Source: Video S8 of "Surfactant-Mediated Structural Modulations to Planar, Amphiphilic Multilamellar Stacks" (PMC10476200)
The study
The authors mix the bilayer-forming phospholipid POPC with a micelle-forming zwitterionic surfactant, DDAPS or O-Lyso-PC (a single-chain lysolipid), dry the mixtures on solid supports, and examine how they organise when hydrated by water vapour. Methods include X-ray diffraction, optical microscopy and atomic force microscopy. There are no cells.

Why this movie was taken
It belongs to a set of nine in which dried films are instead put in direct contact with bulk liquid water (POPC alone, or POPC with either surfactant at 1:1 to 1:4). Here the film is 1:3 POPC:O-Lyso-PC (molar ratio); 10 µL of deionized water is placed directly on top. Single-panel brightfield, inverted microscope, 20x air objective, greyscale; no dye, so contrast is optical only. Scale bar 20 µm. No clock is printed; the frame interval and the moment of water addition relative to the first frame are not stated. About half of the 973 frames are duplicates.

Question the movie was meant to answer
What happens to the dried lipid-surfactant material, and what form does it take, when bulk liquid water reaches it?

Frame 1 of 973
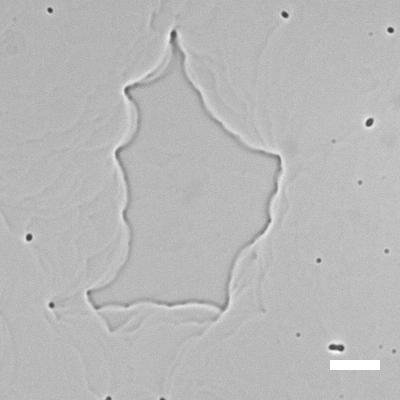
The material is a dried mixture of two phosphocholine lipids with opposing shape preferences. POPC has two chains, is roughly cylindrical and packs into bilayers, while O-Lyso-PC has one chain under the same headgroup, so it favours the strong curvature of micelles. With little water, even micelle-formers can be held in flat, stacked lamellae. Bulk water removes that constraint: headgroups hydrate, layers swell, and the mixture may keep bilayers, bud tubes or vesicles, or disperse as mixed micelles too small to resolve here. With three lysolipids per POPC, the experiment asks which tendency wins.

At this moment the film is still a thin, flat deposit, with no tubes or vesicles evident. Faint, roughly nested lines outside the main contour are probably steps or wrinkles in stacked lamellae. The contour itself, enclosing a smooth area about 110 µm long, marks a sharp change in thickness or refractive index. Its edges bow inward between pointed corners, as if a moving edge were pinned there. The enclosed area could be a thinner gap that the surrounding film is closing, or a thicker remnant that is shrinking; one frame cannot decide. Nor can it show whether water has already arrived. The scattered dark specks are unidentified, possibly lipid aggregates or debris.

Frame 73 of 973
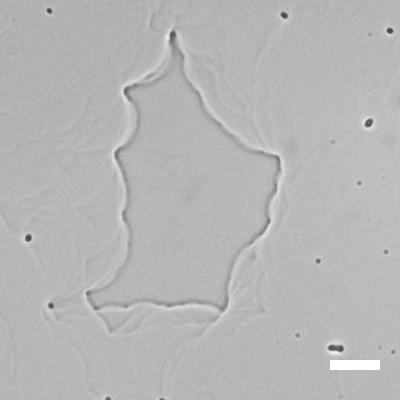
The lipid film is at rest over this interval. Its contour keeps every corner and inward bow, and the faint lamellar steps outside it stay in place relative to the specks; the whole field shifts together by well under a micrometre, which is stage or sample drift. No tubes, vesicles or swelling layers appear.

This stillness argues against the moving edge I raised earlier, at least for now: the film is neither closing over the enclosed area nor shrinking back from it, so the bowed shape is more likely a pattern frozen in as the solvent dried. Lysolipid-rich lamellae meeting bulk water would be expected to swell or lose material quickly, so the simplest guess is that the water has not yet reached this region. A film already in contact but responding too slowly or too thinly to see cannot be excluded, and whether the enclosed area is gap or remnant stays open.

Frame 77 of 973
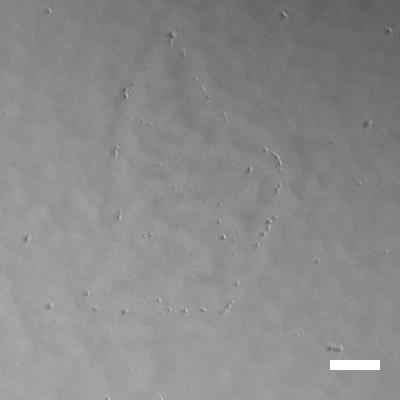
Bulk water has now almost certainly reached the lipids, and the dried structure has come apart within about four frames, supporting my guess that it was still dry before. Just beforehand, water vapour or a thin water film probably ran ahead of the drop: several specks beside the contour gained pale, rounded haloes, a small dark-rimmed body, perhaps a condensed droplet, formed briefly at the top corner, the lower right edge bowed less inward, and the right side doubled into fine folds. Water condensing on the deposit would hydrate the headgroups and loosen the lamellae in this way.

The continuous contour and outer lamellar steps then vanished, leaving beads and short arcs along the old outline, with specks inside it. Lipid contrasts less with water than with air, so thin layers may persist unseen. In the companion movie of POPC alone, however, lamellar edges stay visible under water, so the broken outline here suggests that material was really lost. Rapid dispersal of the lysolipid-rich mixture into mixed micelles would fit, though micelles are unresolvable here. The remnants may be thicker or POPC-richer lipid; no tubes or clear vesicles have grown.

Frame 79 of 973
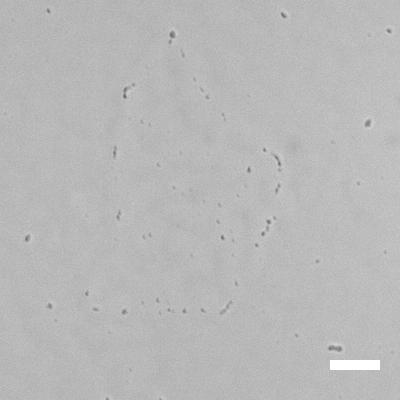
The lipid remnants have come through the water's arrival intact and stay stuck to the support. Every bead and short arc along the old outline is where it was, apart from a slight shift, and none has swollen, budded or sprouted a tube. The one-sided shading on them has gone because the light is now even, probably as the drop's curved edge moved on; that is optical, not a change in the lipid.

This flatter view strengthens the case that the film between fragments was lost: no continuous edge shows, and the faint band that still traced the old contour has almost gone. That band may have been swollen or dissolving lipid now dispersing as mixed micelles, or a thin residue that only slanted light revealed. The fast phase therefore seems over, leaving slower-dissolving remnants. They could be compact, POPC-rich aggregates, but tiny air pockets pinned at former film edges are also possible.

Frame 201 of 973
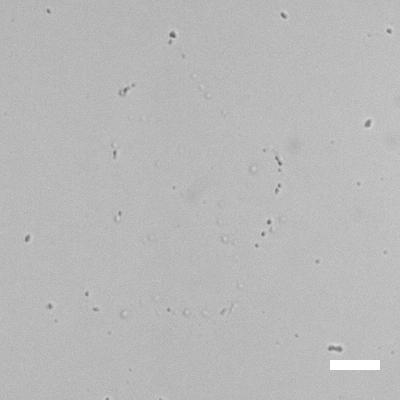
The lipid remnants are now hydrating slowly and one by one. Many beads along the old outline and inside it have changed from compact dark bodies about 2 µm across into pale, rounded ones up to about 4 µm, close to where they started. The short arcs have thinned, broken up or gained a pale lobe. Most of the change came in the first half of the interval, then slowed.

Water entering between the layers would both swell lipid and bring its refractive index closer to water's. Lysolipid can probably also leave into the water, enriching the remainder in POPC and favouring bilayers. The pale bodies may therefore be swollen lamellar lipid or small vesicles, but no membrane is resolved. Lifting off the support could also blur them, though sharp neighbours rule out a general focus shift.

Swelling argues against dissolving air pockets, which should shrink, and revises my picture of remnants that simply dissolve. The specks outside barely change, so they are probably debris or poorly hydrating aggregates.

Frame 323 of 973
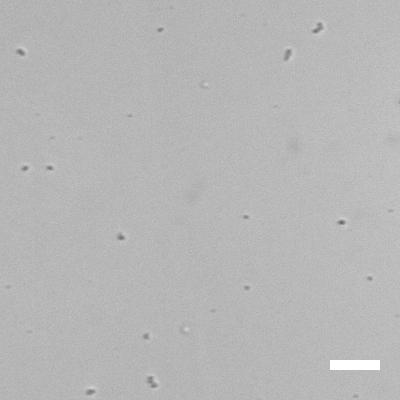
The lipid remnants are still hydrating or thinning, but more slowly. The pale, rounded bodies along and inside the old outline keep their places yet go on fading, losing about a further third of their remaining contrast, and a few become too faint to follow. Compact dark beads and arcs hold steady, as do the specks outside, so a focus change does not explain the fading. Water probably keeps entering the swollen lipid and matching its refractive index to the surroundings, though slow loss of lysolipid would look the same. The dense beads may be POPC-rich lipid that hydrates poorly, or debris. Without fusion, budding or tube growth, nothing suggests that the remaining lipid is building larger bilayer structures.

The remnants' abrupt disappearance near the end is not dissolution: in one frame every body is drawn into a parallel streak while faint smudges belonging to the optics stay put, so the stage has moved to another region.

The new area holds scattered dark aggregates and two pale, rounded bodies about 4 µm across, with no film edge, tubes or clear vesicles. This hints that film loss was widespread and fits dispersal into mixed micelles, but its state before water arrived was not seen.

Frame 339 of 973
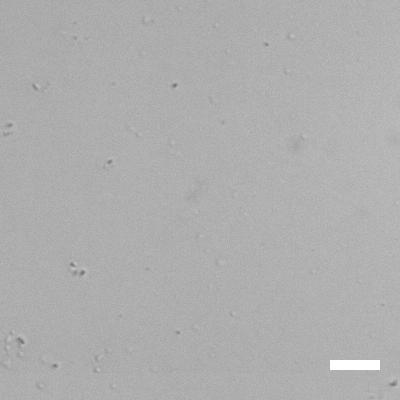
The lipid shows no resolved transformation here; the differences between frames are spatial, because the stage is travelling across the support. Pairs and clusters of aggregates cross the field together with their spacing and shape intact, while the optical smudges stay fixed. That strengthens the stage-move reading over flow, and shows that these aggregates are firmly attached. While the stage paused, they neither swelled nor shrank.

The last region differs: compact dark aggregates are fewer, and many faint, rounded bodies about 1–4 µm across are scattered singly or in loose clusters and short arcs, some beside dark grains. They resemble the pale bodies that formed along the original outline, so they are probably also hydrated, POPC-enriched remnants, perhaps because local film thickness or composition differed. A slight focus difference may contribute to their faintness, and without a resolved membrane they cannot be called vesicles. No region crossed shows continuous film or tubes, so widespread loss to mixed micelles remains plausible, though none of these areas was seen dry.

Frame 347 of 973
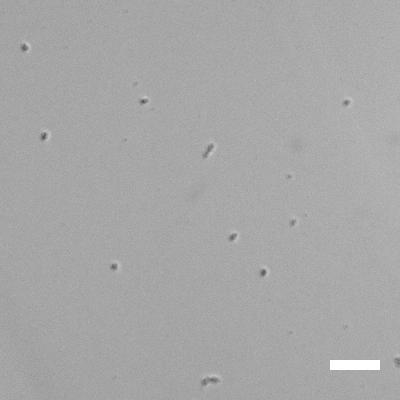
The lipid shows no resolved change in form here. The stage is still crossing the support, and familiar clusters move through the field with their spacing intact, stretched only by motion blur.

Where the view sharpens again, the residue differs from the last region: compact, dark, well-separated grains about 2–3 µm across, with almost none of the pale, rounded bodies. Two longer pieces, about 7–8 µm, lie at different angles, so blur did not make them. Their lumpy outlines suggest joined grains or a scrap of old film edge rather than a smooth lipid tube.

The patchiness suggests that the outcome of wetting depends on local thickness or composition, with swollen remnants in one place and dense ones nearby. These grains may be poorly hydrating, POPC-rich lipid or simply debris; a small focus difference could also deepen their contrast. The clear space between them still fits loss of film to mixed micelles, but this area may never have carried much film.

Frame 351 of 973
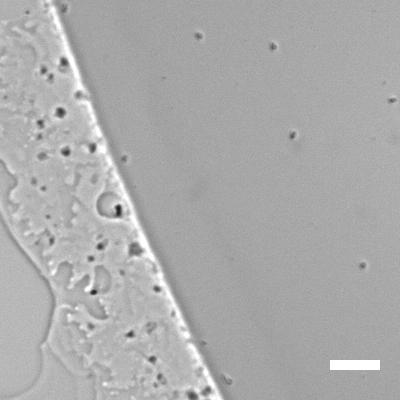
The lipid film survives as a continuous, textured layer on one side of a sharp, gently curved boundary, while the other side holds only isolated grains. The boundary is probably the rim of the water drop, with film beyond it still in air. It entered view together with the known grains, all displaced by about 100 µm, so stage travel revealed it; water did not visibly advance.

The surviving film has bowed smooth areas like the first region's contour, scalloped gaps and a round hole about 10 µm wide beside a dark grain. These probably formed as the film dried, though vapour near the drop may have softened it and let gaps open.

This contrast strengthens the case that bulk water removed the film, probably as mixed micelles, and makes never-coated support a less likely explanation for the clear side. Similar dark grains on both sides suggest that some already sat in the dry film. An original deposit edge or an air pocket's rim remains possible; no tubes or clear vesicles line the boundary.

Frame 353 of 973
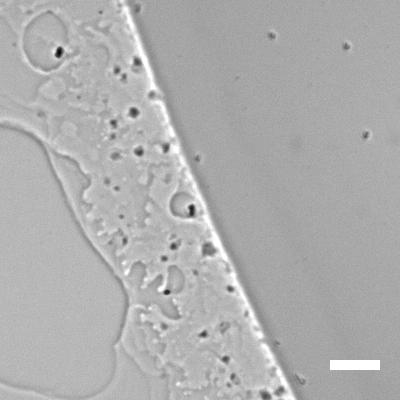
The lipid film and the boundary beside it do not visibly change here. The stage has moved about 29 µm, carrying the film, its holes and the grains on the clear side together. The round hole keeps its width and its distance from the boundary, so the probable drop rim is stationary, perhaps pinned by the film edge, and any nearby vapour has not visibly widened the gaps in this brief interval.

The newly exposed film adds a clue about its structure. A second rounded hole, about 18 by 24 µm, also has a dark grain just inside its edge. Paired this way, grains may have started local dewetting as the film dried, although many others sit in intact film. A larger smooth area, about 110 µm long, has a similarly plain interior and a lobed edge, as if gaps had merged. This modestly favours reading such areas, perhaps including the first contour, as thin or bare gaps rather than thick remnants, but thickness is not measured.

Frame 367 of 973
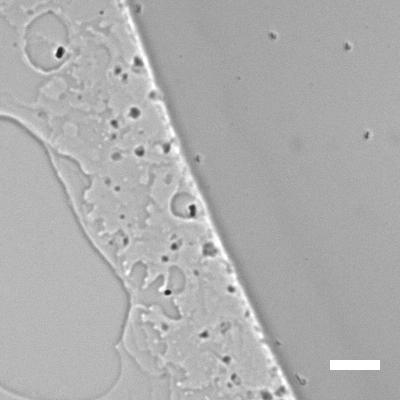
The lipid film beside the drop is not completely frozen: the large smooth area within it is slowly widening. Relative to the grains, its upper edge has advanced about 3 µm and its lower right edge about 2 µm, mostly late in the interval, while the corners between them stayed put. A brief focus change came and went, but the displacement remains once the grains are sharp again.

An edge that bulges outward between fixed corners behaves like a pinned fluid contact line. Vapour from the drop has probably hydrated the lamellae enough to flow, letting a gap open, but a thin pool of water or lipid-rich liquid growing by condensation would look similar. The stiffer textured film, the round hole and the probable drop rim barely changed, so softening is local. This corrects my view that such areas are simply patterns left by drying, and makes a mobile first contour plausible again.

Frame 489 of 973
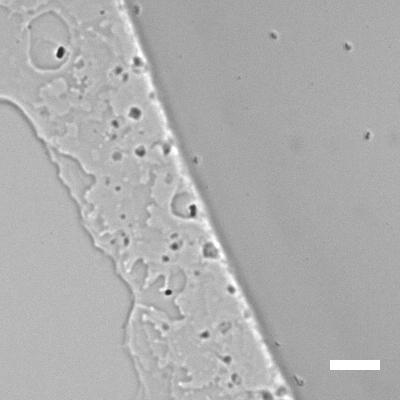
The softened lipid film keeps pulling back, and the large smooth area now opens past its old limits. Relative to the grains, its upper edge advances about 6–7 µm, and its closed lower lobe breaks open early on, shifting the edge there by a similar distance. After a later jump the motion stalls. Meanwhile the smooth side beside the drop turns scalloped, with lobes a few micrometres wide bulging into the film between cusps while its mean position barely moves.

This jump, pin and stall pattern fits a contact line catching on lamellar steps and thicker lipid. Uptake of vapour or a condensed water layer probably makes some film fluid enough to retract or dissolve, while stiffer patches hold. Growth of a liquid pool remains possible.

The larger round hole does not widen; its outer side flattens inward by 1–2 µm, so softening does not simply enlarge every gap. The probable drop rim creeps about 1–2 µm over the film, mostly early on, while nearby grains stay put, so the boundary itself moves; spreading water or slow loss of film at its edge would both fit, and a slight focus difference could contribute. No tubes or clear vesicles form.

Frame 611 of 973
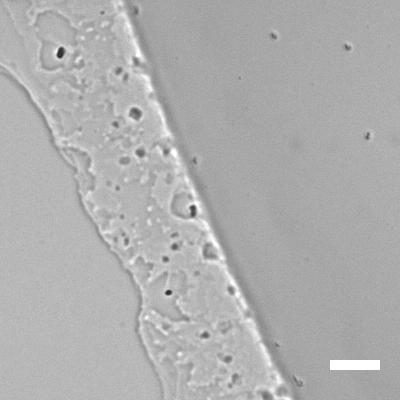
The hydrated film behaves more clearly as a soft, flowing material, and it moves both ways. The upper part of its edge spreads back over the smooth area by roughly 2–6 µm and recoils at least four times, about once every ten frames, hinging on a fixed cusp. The swings then shrink, the edge runs forward about 10 µm past its old position, and it nearly stalls for the rest of the interval. Over the same period the middle and lower edge ratchets forward by about 3–9 µm.

Repeated reversals argue against dissolution as the main cause at this edge, since dissolved lipid would not return; a meniscus or soft film redistributing between pinning points fits better. Lipid films take up and release water as humidity rises and falls (PMC12044696), so pulses of moist air over the film could drive such swings, but this is a guess; vibration or an unsteady drop could also do so.

During the swings the larger hole's facing side buckles inward about 5 µm, and a faint new line, perhaps a fold or lamellar step, appears nearby. One pale aggregate also shifts about 3 µm toward the rim while its neighbours hold, so the film is probably displaced locally. Angular patches within the strip break into small beads, as expected if softened lamellae round up under surface tension. The probable drop rim creeps less than 1 µm toward the film. No tubes or clear vesicles form.

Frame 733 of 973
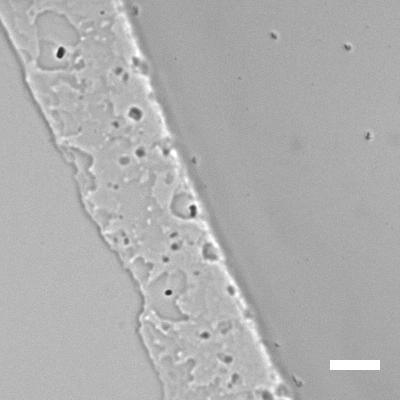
The softened film rests along most of its length but still slips at its upper end. The upper stretch of its edge with the smooth area pivots on the fixed cusp below it and advances about 6 µm in two separate slips of 2–3 µm, one early and one near the end of the interval, with slow creep between them. The lower edge barely shifts, and nothing swings back this time. A line held by an obstacle and then released would move this way, probably driven by surface tension.

The former bow has straightened, leaving a strip about 40–45 µm wide and nearly parallel to the drop rim, which hardly moves here. Vapour or a thin water layer spreading from the drop may set how far the fluid lipid extends, although edge tension alone could also straighten it.

The larger hole's lower corner is drawn a micrometre or two toward the new edge, yet a thin bridge of film still separates them. A few angular gaps inside the strip become rounder, supporting slow relaxation of fluid lamellae. No tubes or clear vesicles appear.

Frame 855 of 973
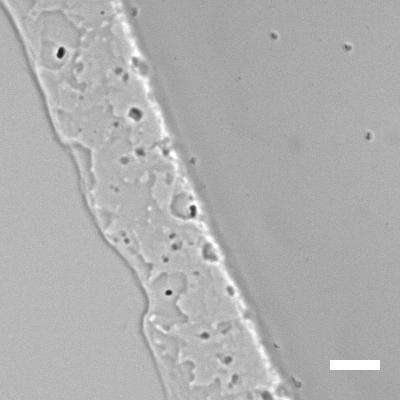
The softened lipid film keeps slipping, and midway it briefly spreads again. After slow creep, the whole edge with the smooth area moves outward by about 1–2 µm for a few frames, then recoils slightly past its starting place. The kinks and folds along the edge even out into gentle curves in that pulse and stay smoother. Textured patches inside the strip change outline at the same time, so the event reaches through the film. A short burst of hydration would loosen the lamellae, letting the edge escape fine obstacles and tension shorten it, but the trigger is not visible.

Over the interval the upper part advances about 3–5 µm, partly in this step and partly by creep before and after it; the lower part advances 1–2 µm, largely in the step, and the stretch between them barely moves.

Just inside this edge, a double-scalloped gap straightens between its end points in the last few frames, and some texture along the lower margin gives way to a smooth band with a ragged inner boundary. The outer edge may therefore be the meniscus of a hydrated, lipid-rich liquid layer, with stiffer lamellae retreating separately beneath it.

The larger hole's facing side is pushed inward about 2 µm and its lower corner rounds off, consistent with fluid lipid between them. The probable drop rim creeps about half a micrometre toward the film, and no tubes or clear vesicles form.

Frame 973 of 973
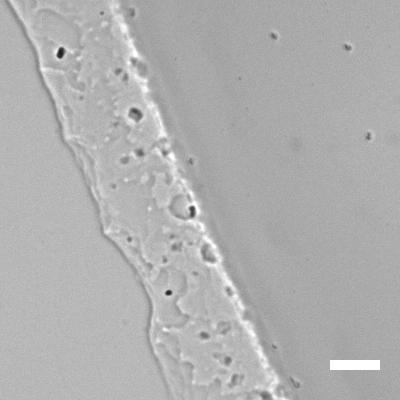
The softened lipid film spreads out once more and then narrows to the end of the movie. At the start of the interval the edge with the smooth area swells outward by up to about 3–4 µm along its middle and lower stretches, then recoils within a few frames, past its earlier position above and below. A cusp between the middle and lower parts holds throughout. After a long stall and a small flicker, the upper edge creeps another 1–2 µm at the end, for a net advance of about 2–3 µm in most places.

As the edge recoils, several dark bodies about 3–6 µm long appear within the strip, some beside existing grains and one at the larger hole. They lose half their contrast within a few frames and are gone within about twenty. None appears in the drop or on the smooth area, so they probably formed in or on the film, perhaps as droplets beading up and then being absorbed, though small gas pockets are possible.

The gap behind the edge is squeezed to a sliver, which supports an outer meniscus over or around stiffer lamellae. Fine texture and several small dark patches inside the strip fade, as expected if lamellae relax, though dissolution or slight defocus could contribute. The larger hole loses part of its outline as the edge nears it.

The probable drop rim creeps up to 1 µm farther over the film while the grains just outside it stay put. No tubes or clear vesicles form, consistent with micellar dispersal, which remains inferred.

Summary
The film mixes two-chain POPC, which packs into bilayers, with a threefold excess of single-chain lysolipid, which favours micelles; scarce water can hold both in stacked lamellae. No clock is given, so frame numbers serve as times. The first region stayed still through frame 73. By frame 77 its contour had softened and then broken up, almost certainly as water arrived, leaving beads and short arcs. By frame 201 about half of these had become pale, rounded bodies up to about 4 µm across, probably hydrated and POPC-enriched; they went on fading slowly until frame 319, while dense beads stayed unchanged. The stage then moved across other grain-strewn regions. From frame 351 a textured film appeared beside a boundary, probably the drop's rim, which crept 3–4 µm over the film by the end. Between frames 367 and 973 the film's opposite edge moved toward that rim in slips and pauses, with brief outward swings near frames 497–555, 777 and 857. Embedded grains mostly stayed fixed, so a hydrated lipid or liquid meniscus probably slid over stiffer, attached material.

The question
The movie answers partly. Where bulk water apparently reached the film, its continuous structure was lost within a few frames (73–77), leaving small attached remnants that partly swelled and slowly faded (79–319). No tubes or clear vesicles were resolved in any region. In the companion movie of POPC alone, lamellar edges stay visible under water and large rounded, vesicle-like bodies are present, whereas the 1:4 lysolipid film vanishes as abruptly as this one, so the loss goes with the lysolipid. The sharp contrast between film and nearly clear support (351–353) agrees, if that boundary is the drop's rim. Dispersal into mixed micelles is the most likely fate of the lost material, but micelles cannot be seen here, and thin residual bilayers or small vesicles could escape detection. The slow changes in frames 367–973 probably concern film outside the drop, so they say little about bulk water.

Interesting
1. The remnants followed two fates: about half paled and swelled, then faded ever more slowly, while the rest stayed dense. Lysolipid may leave first, stranding POPC-rich lipid where the film was thicker. I am moderately sure of the swelling, but not of the composition. Raman mapping, or POPC and lysolipid carrying different fluorophores, could test it.

2. The film's inner edge did not only stick and slip: it repeatedly spread outward and recoiled, about every ten frames near 497–531 and again near 777 and 857, the last time followed by short-lived dark bodies in the film. Lipid films take up and release water with humidity (PMC12044696), so moist-air pulses could drive this. I am confident of the motion, less so of the cause; vibration or an unsteady drop are alternatives. Controlled humidity with interferometric thickness imaging would help.

3. Two rounded holes each held a dark grain near the edge (351–353). Grains may seed dewetting, but many others sit in intact film, so confidence is low. Filtering the lipid solution, or seeding it with known particles, and filming the drying would test this.

